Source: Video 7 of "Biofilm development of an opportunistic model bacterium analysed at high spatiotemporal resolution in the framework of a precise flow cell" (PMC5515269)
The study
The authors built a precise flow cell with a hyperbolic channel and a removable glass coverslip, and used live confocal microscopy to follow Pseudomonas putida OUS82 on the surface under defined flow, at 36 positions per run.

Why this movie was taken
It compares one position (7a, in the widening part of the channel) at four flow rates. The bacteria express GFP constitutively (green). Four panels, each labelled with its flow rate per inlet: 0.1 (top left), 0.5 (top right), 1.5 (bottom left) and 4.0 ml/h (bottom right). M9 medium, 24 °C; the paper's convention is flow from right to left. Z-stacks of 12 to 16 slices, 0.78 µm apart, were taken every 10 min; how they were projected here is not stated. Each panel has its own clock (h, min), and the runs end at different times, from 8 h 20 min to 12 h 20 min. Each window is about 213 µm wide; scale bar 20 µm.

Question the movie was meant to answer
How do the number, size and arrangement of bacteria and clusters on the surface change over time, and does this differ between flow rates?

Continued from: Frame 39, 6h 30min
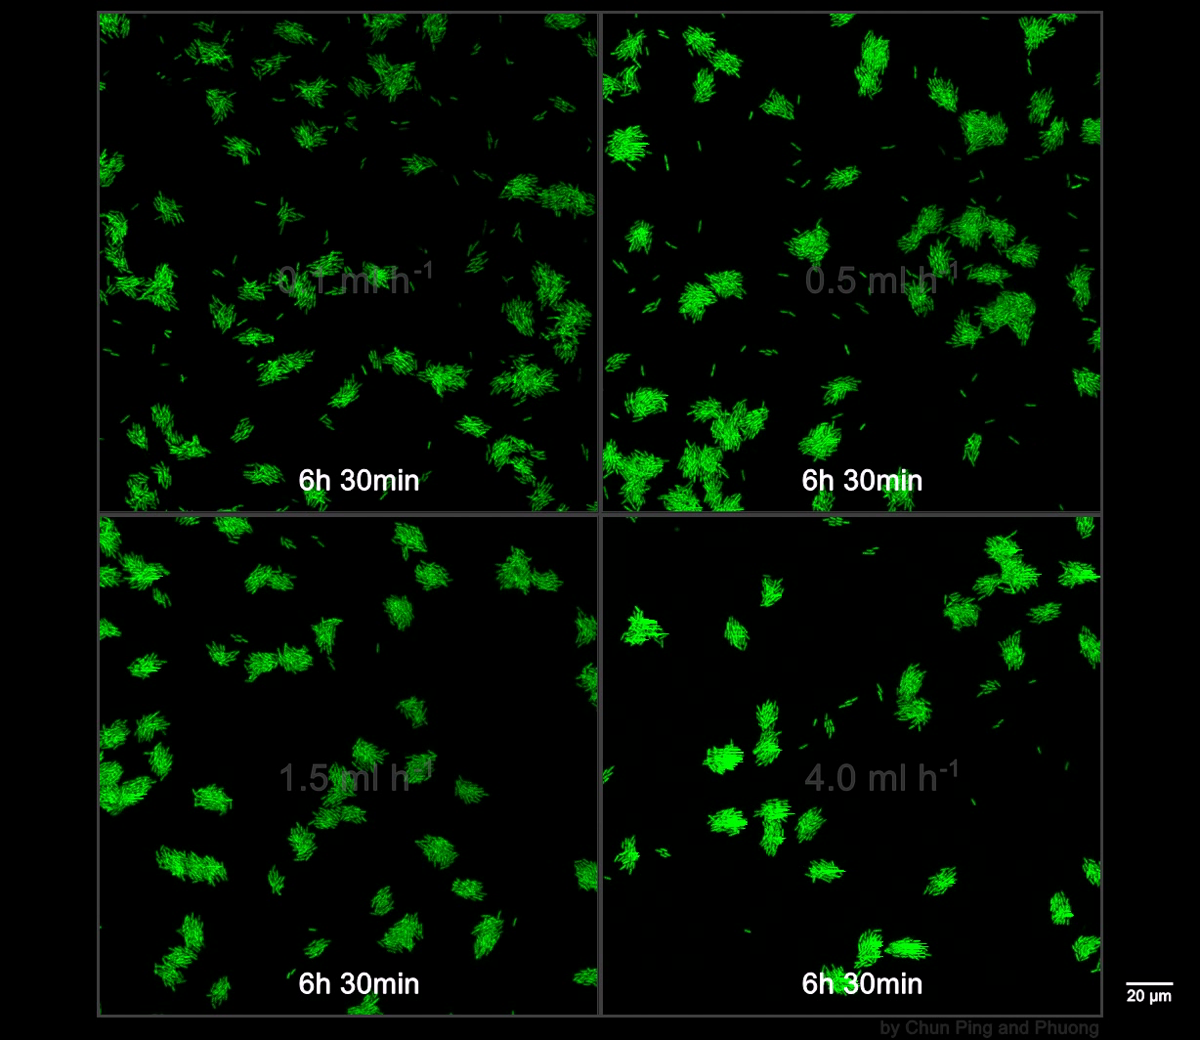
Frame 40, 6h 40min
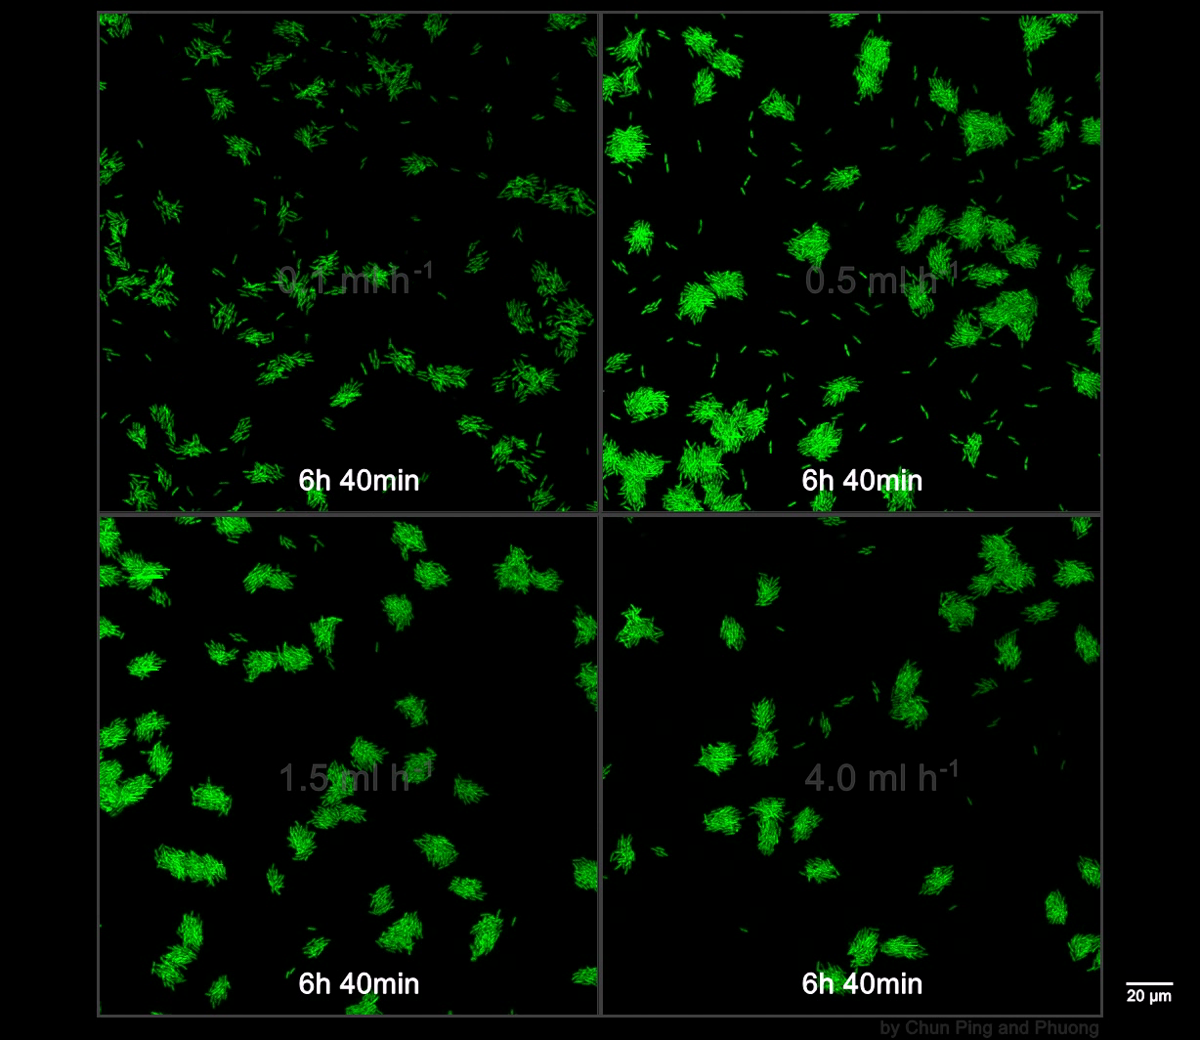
At 0.1 ml/h, *P. putida* clones are now coming apart across the whole field. Within 10 min many compact clusters become open meshes with dark gaps between rods, including the pair near the right edge and the large cluster near the top. The panel is also dimmer, but dimming alone would not open gaps. Cells are leaving from inside clones as well as from their edges, so the earlier local fraying now looks like the start of general dispersal. In other work, starved *P. putida* lowers cyclic-di-GMP, and the protease LapG then cuts LapA free. Slow supply of carbon or oxygen to a growing population probably triggers that here.

At 0.5 ml/h, single rods on bare glass roughly double while clones stay dense. This supports resettling of cells released largely elsewhere, perhaps upstream.

At 1.5 and 4.0 ml/h, clones remain compact with few newcomers, so shear is not driving release. The dimming at 4.0 ml/h is panel-wide and does not indicate cell loss.

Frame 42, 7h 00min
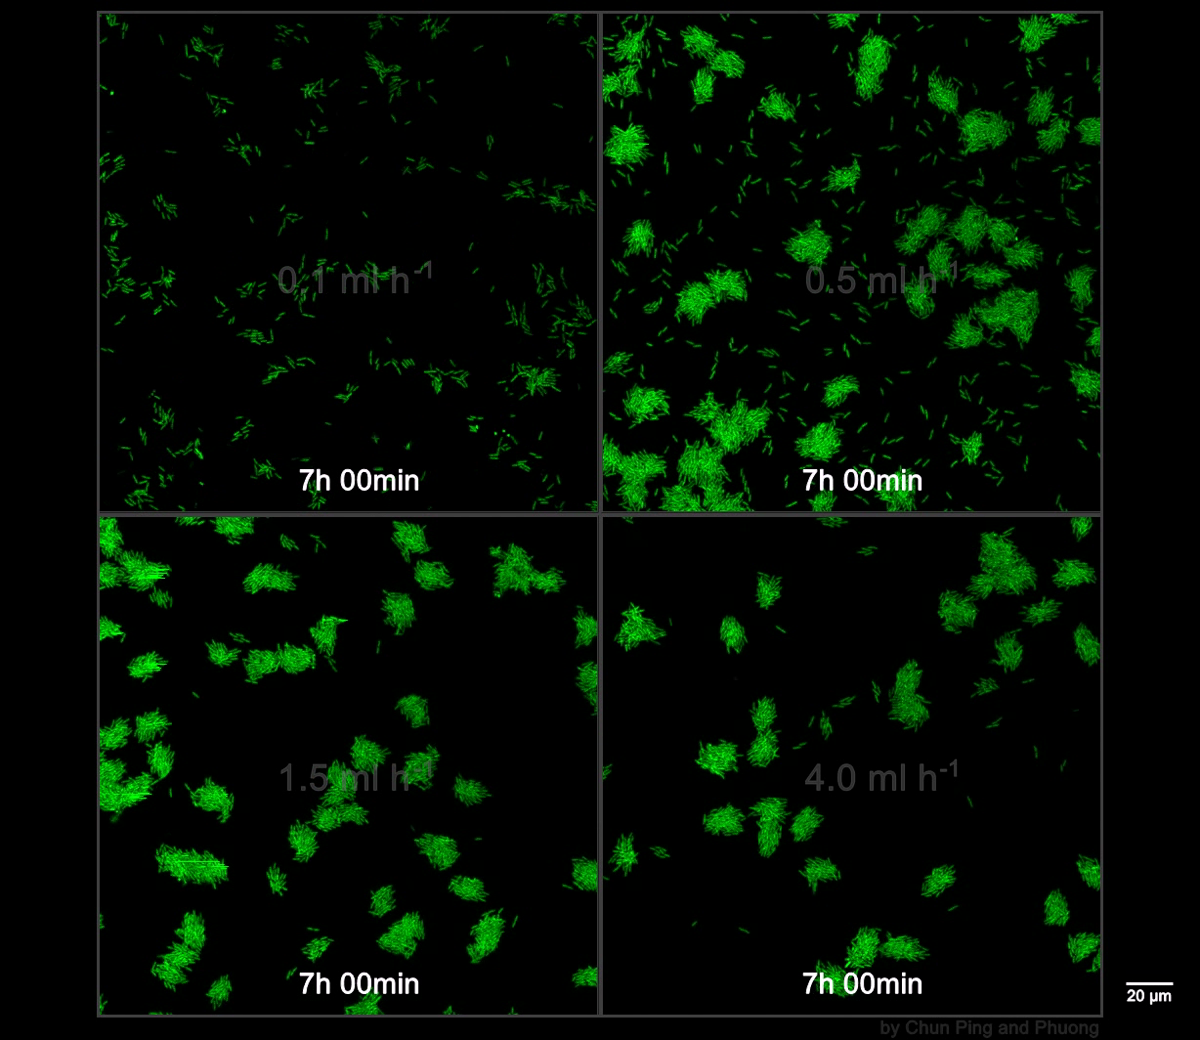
At 0.1 ml/h, *P. putida* dispersal has gone from loosening clones to emptying them. Many clusters of twenty or more rods are reduced to a handful or so, with the steepest loss in the first 10 min. The rods left behind stay on the old footprints, often keeping their orientation, so cells let go individually instead of whole clusters tearing off. Release is uneven: one clone near the right edge keeps a dense core. A few bright round spots at 7 h may be rods standing on end, perhaps held by one pole before leaving. Bare glass gains no crowd of singles, so most released cells probably drift or swim away.

At 0.5 ml/h, singles keep accumulating, too fast for division alone, while resident clones stay compact. At 0.1 ml/h a similar influx preceded dispersal, so these clones may follow.

Clones at 1.5 and 4.0 ml/h stay tightly packed and keep growing, covering about a fifth more glass than 20 min ago, consistent with better supply delaying release.

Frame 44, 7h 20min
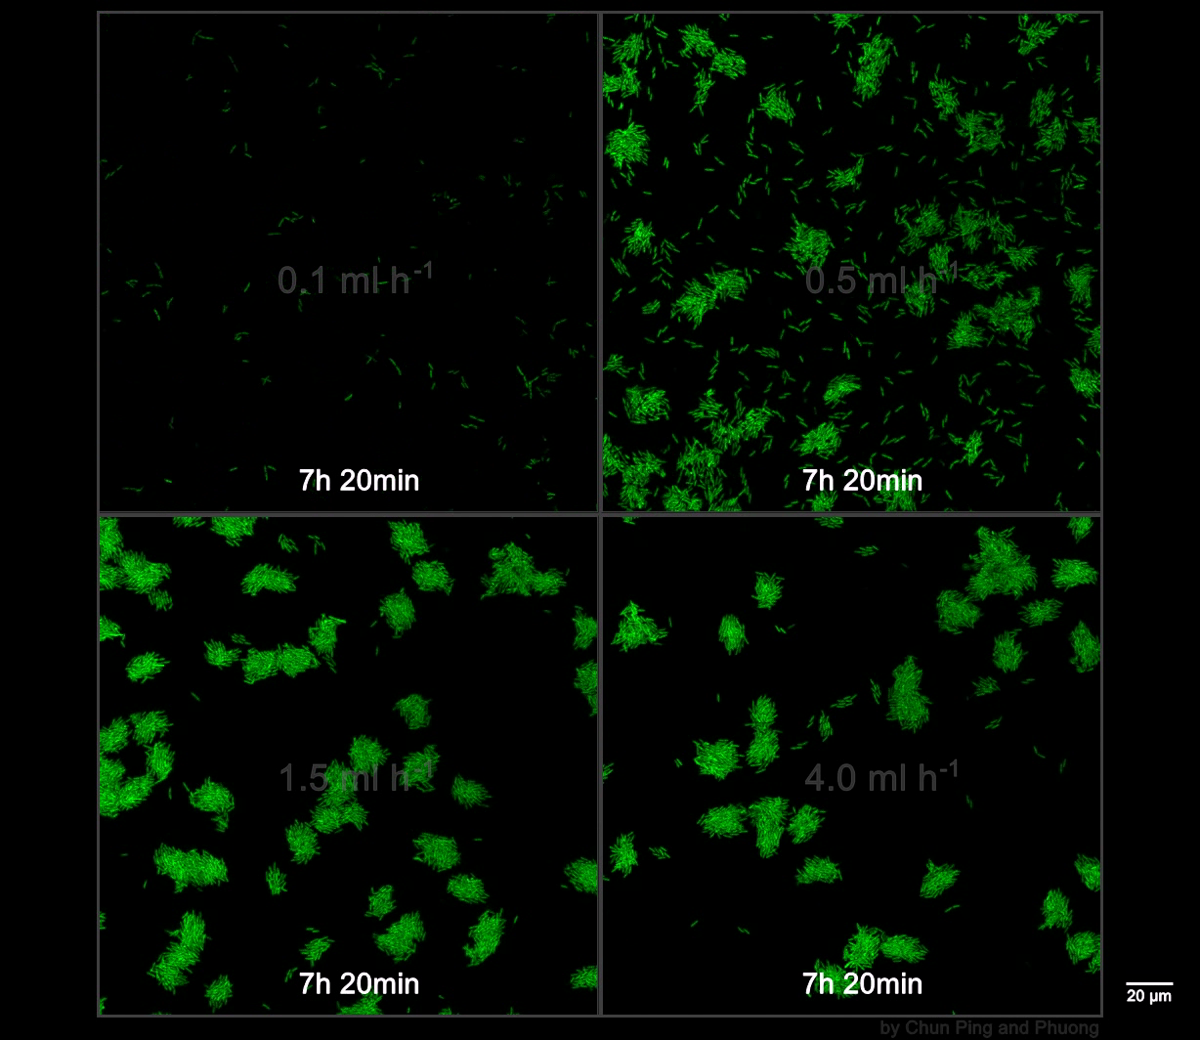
*P. putida* dispersal has now reached 0.5 ml/h, as its earlier influx of singles suggested. By 7h 10 dark gaps open inside the large merged cluster at the lower left, and by 7h 20 that cluster and the merged group at the right are loose meshes. Release is uneven, since the isolated clone at the left edge stays dense. Larger clusters may deplete their surroundings sooner. Singles remain plentiful on bare glass, so attachment persists while clones loosen.

This begins about 30 min after general dispersal at 0.1 ml/h, a short delay for fivefold faster flow. The larger population at 0.5 ml/h probably raised demand, offsetting much of the extra supply.

At 0.1 ml/h clones shrink to scattered rods, with no visible regrowth. That panel is dimmer, so some faint cells may be missed, but the loss is real. At 1.5 and 4.0 ml/h clones stay compact and widen by about another sixth in 20 min, still with hardly any newcomers, so growth there continues to outpace release.

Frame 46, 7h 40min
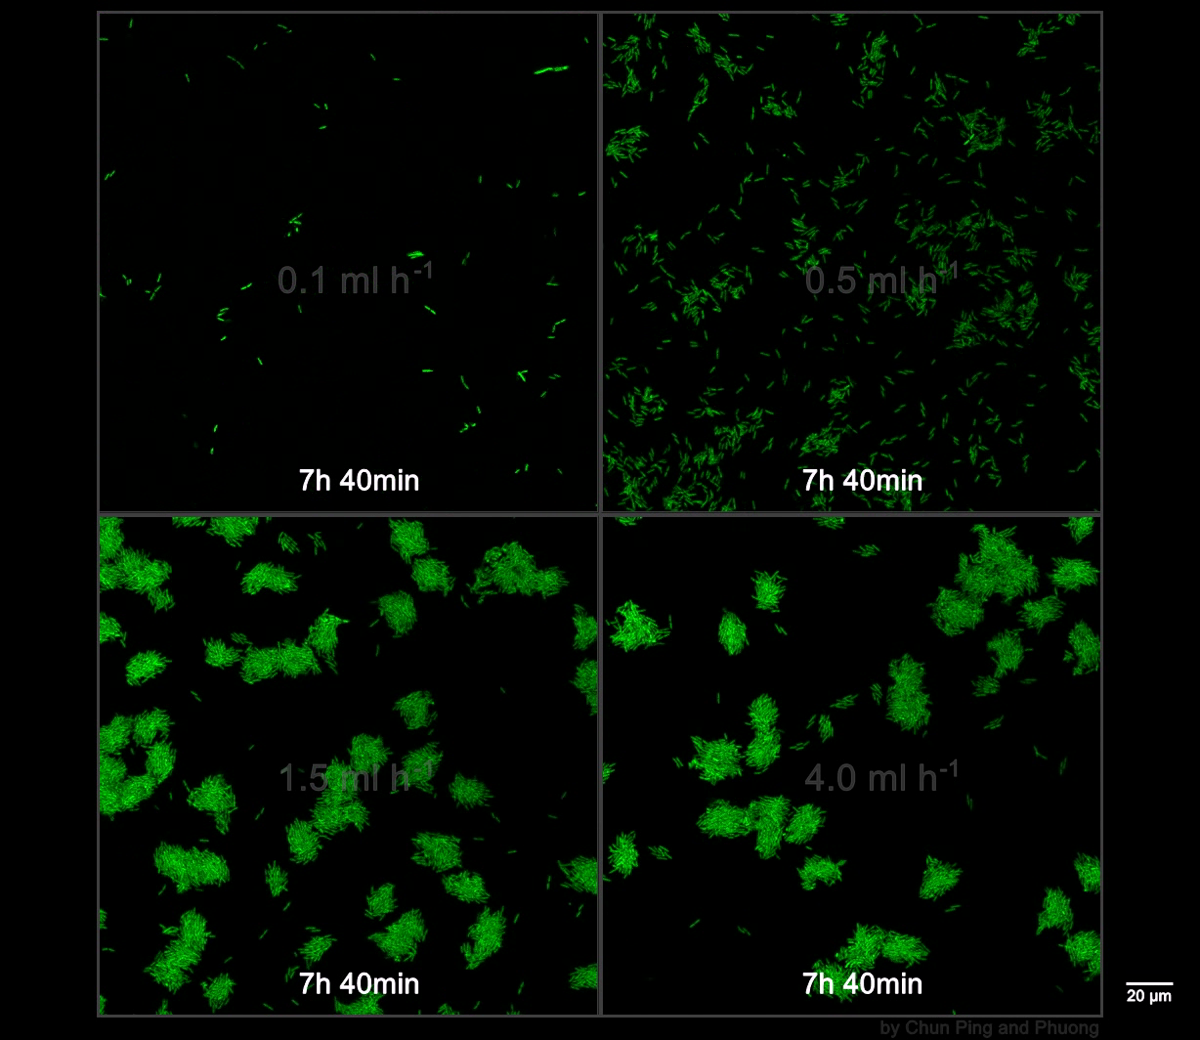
At 0.5 ml/h, *P. putida* dispersal is now general. Clones thin modestly by 7h 30, then sharply in the next 10 min, leaving open patches of rods on their old footprints. The isolated clone at the left edge, dense at 7h 20, has loosened too, so its resistance was only a delay. Bare glass gains no matching crowd, so most released cells have probably left the field. Many remaining rods look shorter, which could mean division without regrowth under starvation, though tilt or dimming could mimic it.

At 0.1 ml/h a few dozen rods persist. The panel is brighter again, confirming that cell loss was real. One long, bright body, a filament or end-to-end chain, has newly appeared.

At 1.5 ml/h clones still widen, but several singles have landed and the cluster at the upper right has loose rods on its downstream flank, possibly an early sign of release. At 4.0 ml/h one small clone has lost a few rods from a flank, while the others remain compact and widen by about a sixth.

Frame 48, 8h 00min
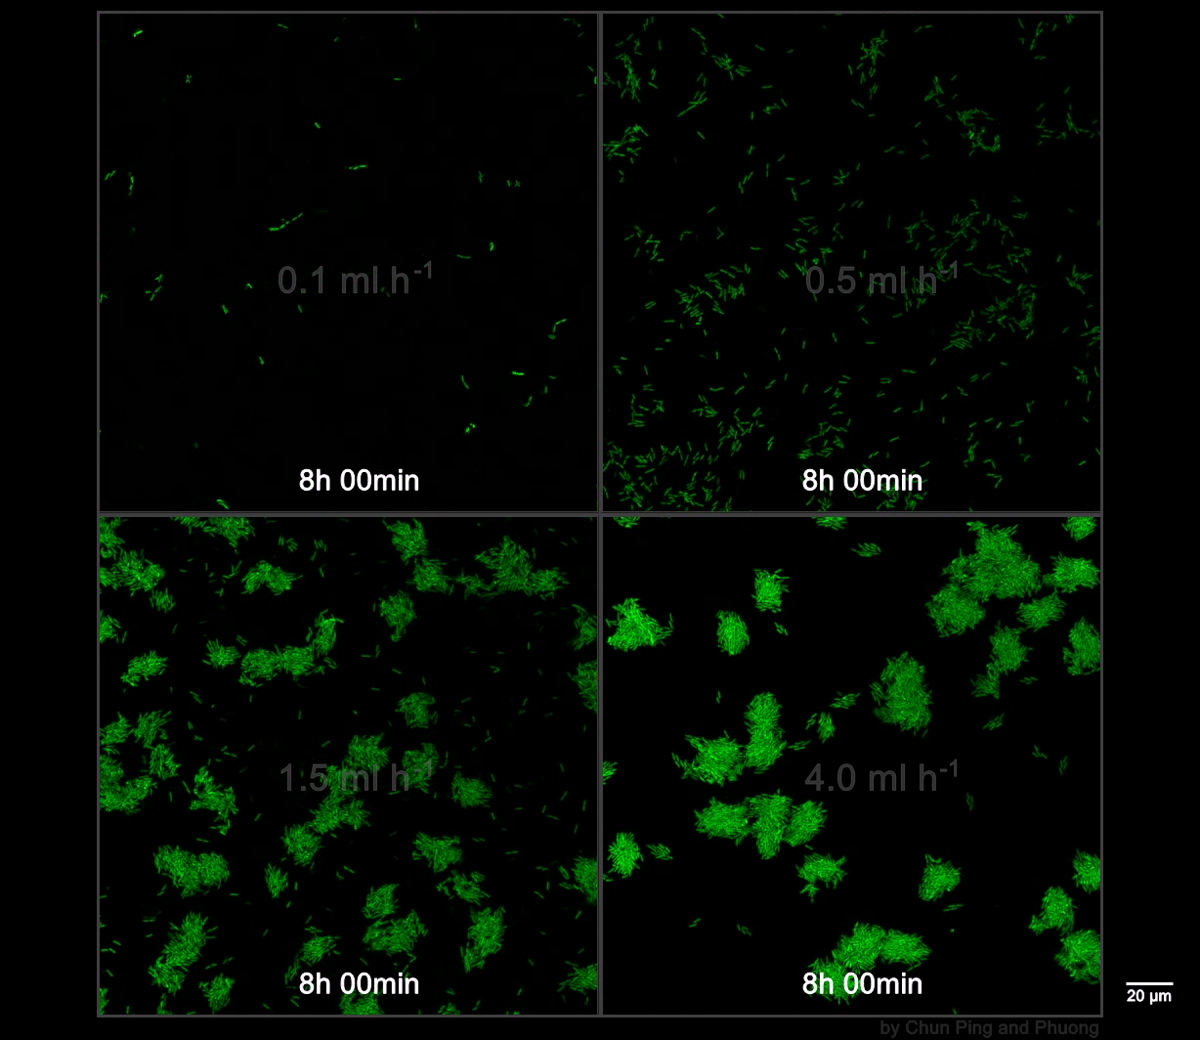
At 1.5 ml/h, *P. putida* clones are now starting to disperse, the third flow rate to do so. By 7h 50 the ring-shaped cluster at the left edge opens gaps, and by 8h it and its neighbours are visibly looser. A clone just to its right has become ragged, and the cluster at the upper right has lost rods from its downstream flank. The panel is dimmer, but dimming alone would not reshape clones. Well-separated singles on bare glass more than double over the 20 min, the rise being already clear at 7h 50, so here resettling and loosening nearly coincide. The left side is downstream, so medium already depleted by upstream clones could explain the earlier release there, though many clones elsewhere stay fairly dense.

At 4.0 ml/h clones keep widening, by about 15 to 25% in 20 min, and neighbours close up, with few newcomers. The flank loss at 7h 40 was therefore not the start of dispersal.

At 0.5 ml/h remnants keep thinning. At 0.1 ml/h the long bright body is gone by 7h 50, so its attachment was brief, while a short chain appears elsewhere and stays.

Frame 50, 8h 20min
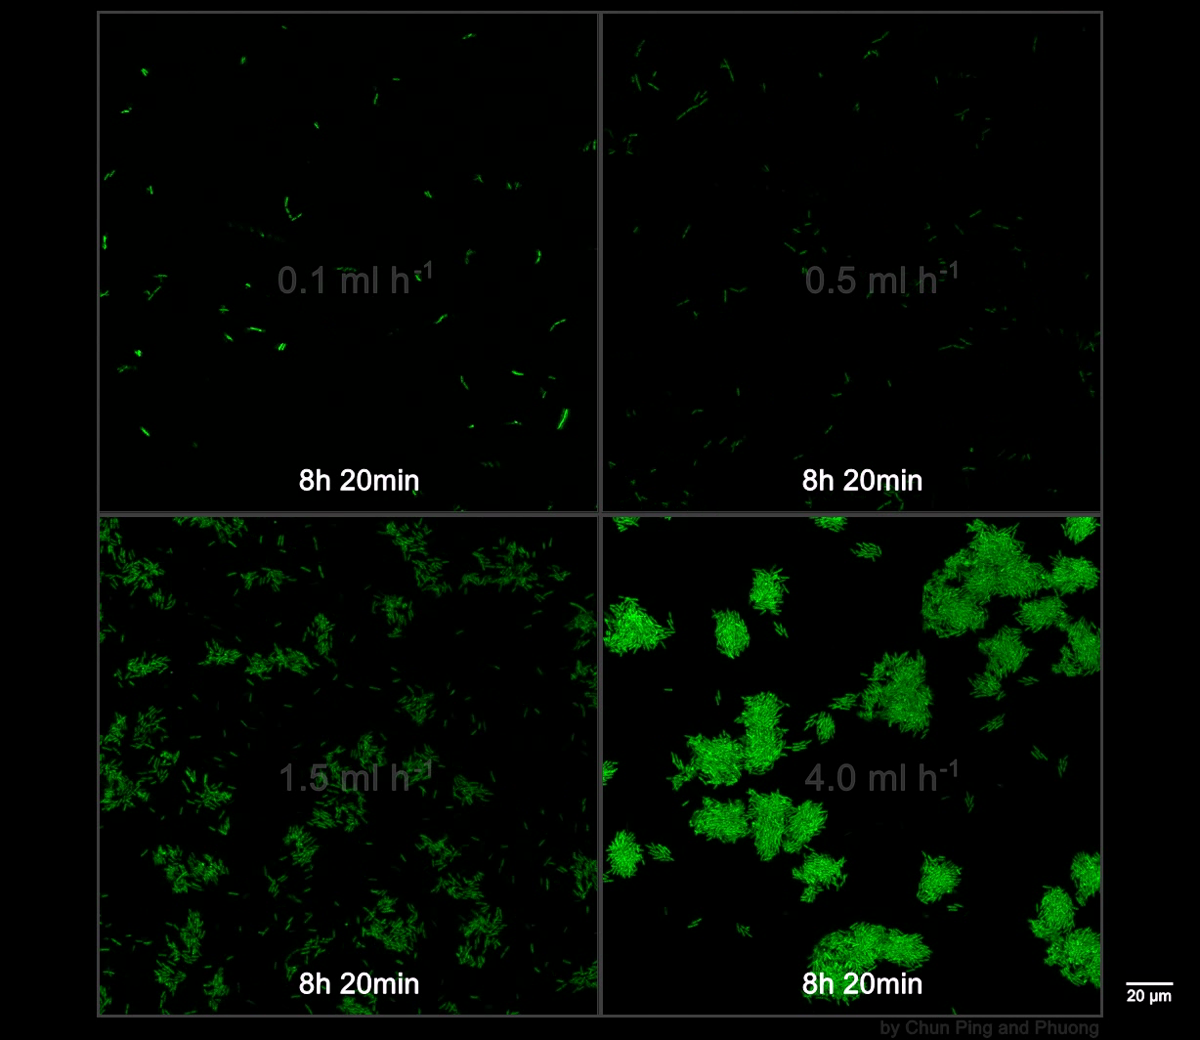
At 1.5 ml/h, *P. putida* dispersal has gone from local to general. By 8h 10 clones throughout the field have dark gaps, and by 8h 20 nearly all are open meshes on their old footprints. The earlier downstream lead was therefore brief. Singles persist on bare glass but do not account for the missing cells, so most have probably washed out or swum away. General release has now followed the order 0.1, 0.5, 1.5 ml/h, consistent with supply setting its timing.

At 0.5 ml/h clone remnants and resettled singles alike disappear, leaving scattered rods. Dimming may hide some, but loss of both suggests adhesion is failing in individual cells, not just between clone-mates. At 0.1 ml/h bright rods keep arriving and leaving, including another long body, without regrowth.

At 4.0 ml/h clones large and small still widen, mostly by 20 to 30% in 20 min, and stay tightly packed, so none is releasing many cells yet. The new area lies mainly on the downstream side, more so than before. Growth deflected by flow, piled cells spreading over the glass, or cells shed and caught again just downstream could each explain that.

